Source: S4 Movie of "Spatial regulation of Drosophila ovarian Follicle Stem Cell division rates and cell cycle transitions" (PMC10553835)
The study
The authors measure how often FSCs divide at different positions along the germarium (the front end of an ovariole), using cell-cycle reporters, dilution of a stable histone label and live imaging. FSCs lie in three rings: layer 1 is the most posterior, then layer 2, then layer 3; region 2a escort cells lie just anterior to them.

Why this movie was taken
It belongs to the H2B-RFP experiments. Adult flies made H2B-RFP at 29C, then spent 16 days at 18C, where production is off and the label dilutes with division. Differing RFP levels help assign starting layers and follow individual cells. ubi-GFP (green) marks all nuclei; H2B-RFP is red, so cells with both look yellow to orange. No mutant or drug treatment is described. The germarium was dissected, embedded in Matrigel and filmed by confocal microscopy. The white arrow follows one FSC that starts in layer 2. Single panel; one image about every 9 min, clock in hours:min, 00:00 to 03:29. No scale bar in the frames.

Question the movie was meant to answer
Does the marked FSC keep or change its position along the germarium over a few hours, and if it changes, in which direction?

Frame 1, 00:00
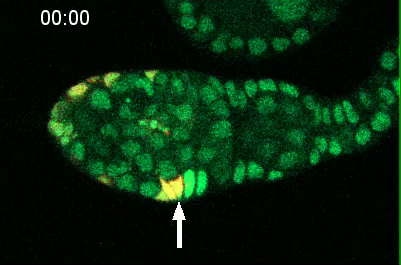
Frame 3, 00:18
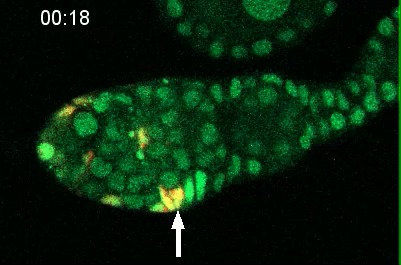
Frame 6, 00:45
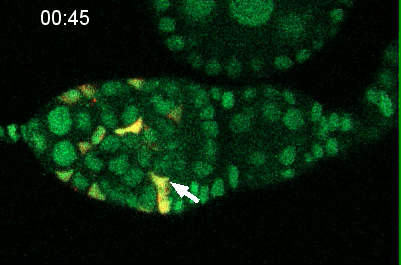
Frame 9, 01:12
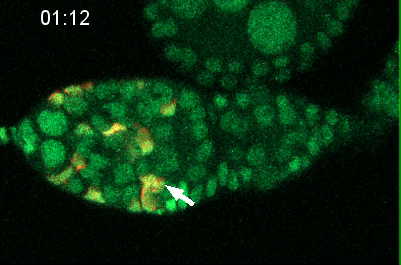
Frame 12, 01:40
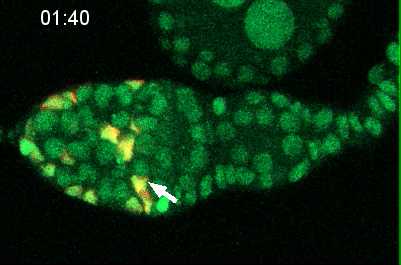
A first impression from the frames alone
A sharp RFP boundary persists beside FSCs that swap order within hours. Seen: two RFP-high neighbours exchange order within 3.5 h, but no RFP-high and RFP-poor cells visibly trade places; the trace-RFP nucleus and then a GFP-only nucleus stay posterior to the pair. Known: H2B-RFP dilutes with division, so this step reflects different division histories over 16 days of chase. Inference: if swaps at this pace freely crossed layers for days, label should be well mixed. Swaps may be mostly local or back and forth, may rarely cross the slow/fast cycling boundary, or may be faster in the explant than in the fly. Alternatively, cells that cross back could divide fast enough to erase the mixing. One plane and one event cannot decide.

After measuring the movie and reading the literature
Histone-label step persists, but one swap crosses it
In this fly ovary movie a step in histone label lies just behind two stem cells that change order, but a step is already present before dilution, and in one other movie by the authors a strongly and a weakly labelled cell swap across it.

The test that would settle this, swap rates split by label class in 3D across many germaria and two temperatures, could not be run. What follows rests on one wall in S4, one clear event in S3 and a toy model.

Follicle stem cells sit in three rings, and posterior ones divide faster, so a diluting histone label should be weaker posteriorly. The first reader saw two label-rich cells change order in S4 while label-poor cells stayed behind, and asked whether swaps rarely cross that line.

The step is real in this view. The pair reads 0.98 each in frame 1 and the next nuclei 0.22 and 0.04; a step is present in 6 of 6 frames measured on both sides. No label-poor nucleus is seen passing the pair in 24 of 24 displayed planes, and the pair does reverse order. Against a clean border: green is saturated, the plane jumps, the posterior neighbour is not proven to be one cell, and half-labelled nuclei lie anterior and at the other wall.

An absolute barrier is contradicted, but by a single clear event. In S3 one high and one low cell reverse order in 8 h (1.34, 0.83, 1.11, 1.26 against 0.22, 0.23, 0.34, 0.33). They overlap for more than an hour and a second green nucleus lies close, so identity there leans partly on the authors' arrows. Red background also rises late. S5 is weak: its cell starts level with the high cell, and the germarium rolls.

Nor is the step purely division history. S2 Fig shows a step before any chase, with GFP giving the same pattern, and the text gives starting means of 1, 0.91, 0.69 and 0.41. That faster posterior division sharpens it is the paper's measurement, not seen in S4.

The conditional argument has some force. In the model, 0.02 swaps per layer-2 cell per hour at 18C nearly equalises layers 1 and 2 and fits poorly. Rates of 0.001-0.0024 fit best and keep a step, but zero and 0.0048 are not far behind, and the fit needs 8-11-fold slower division. The model shows compatibility, not a rate.

The paper reports the step, uneven start, exceptional cells and two-way exchange (Fig 7), and it assigns layers by label in these movies. I did not find a comparison of swap pace with gradient retention; that is the only part left, and it is untested.

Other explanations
1. Swaps rarely cross the slow/fast boundary. As an absolute barrier, about 5%: contradicted by 1 clear S3 event and by the paper's statement that roughly half of the FSCs in a layer change layer within 3 d. As 'crossing is slower than the clips suggest', about 45%: S4 shows 0 crossings at one wall, and high modelled rates flatten the gradient (0.0096/h gives a layer 1/2 mean ratio of 0.79, log-likelihood -147). It is compatible with the best explanation. Needs swap rates by label class; not run.
2. Explant or selection inflates the apparent pace, about 40%: movies are chosen examples, the chase was at 18C. Needs rates at both temperatures; not testable.
3. Crossing cells dilute fast and erase mixing, about 50% as a contributor: happens in the model, size unknown, no cell followed through crossing and dilution.
4. Display or plane artefact, under 5% as a full explanation: saturation and plane jumps are real, but the step recurs in S3, S5 and fixed tissue.
5. Circular layer naming: layers in these movies are assigned by RFP. True for naming; does not create the step.
6. S5 as a second crossing: weak. The purple cell is intermediate, 0.26, -0.01, 0.20, 0.60, 0.19, 0.34 against 1.27-2.75 for the red-arrow cell. It starts level with that cell (x 137 vs 135; 134 vs 137) and ends 9-15 px posterior, but the germarium rolls and shortens.

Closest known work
Nearest: PMC10553835 (source, opened): same step, same cells, two-way exchange across it. Left as new: only the unproven comparison of swap pace with gradient retention.
PMC7695452 (opened, passages): FSCs exchange A/P locations (citing Reilein 2017), faster posterior division keeps exchange roughly balanced; no label dilution in the passages read.
PMC7382312 (opened, passages): stochastic conveyor-belt model, rearrangement/division ratio sets functional stem cell number; other tissues, no label dilution in FSCs.
PMC7614894 (search result only, not opened): retrograde movement sets effective stem cell number in mouse intestine.
Reilein 2017: not found in two searches, not opened; 'half in 3 d' is taken from its citation in the source.

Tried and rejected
Watershed of bright nuclei merged touching nuclei; replaced by ratio maps and hand-placed discs. A first S3 crop missed the cells; redone. A model with 2-fold slowing diluted far more than published (at least 92% of layer 1 cells >4x diluted at 7 d at every rate tried, against 45%), so slowing was freed. S5 was first taken as a probable second crossing; measured positions make it weak, so it is no longer counted. Display ratios were not turned into numbers of divisions because green saturates and starting label is uneven.

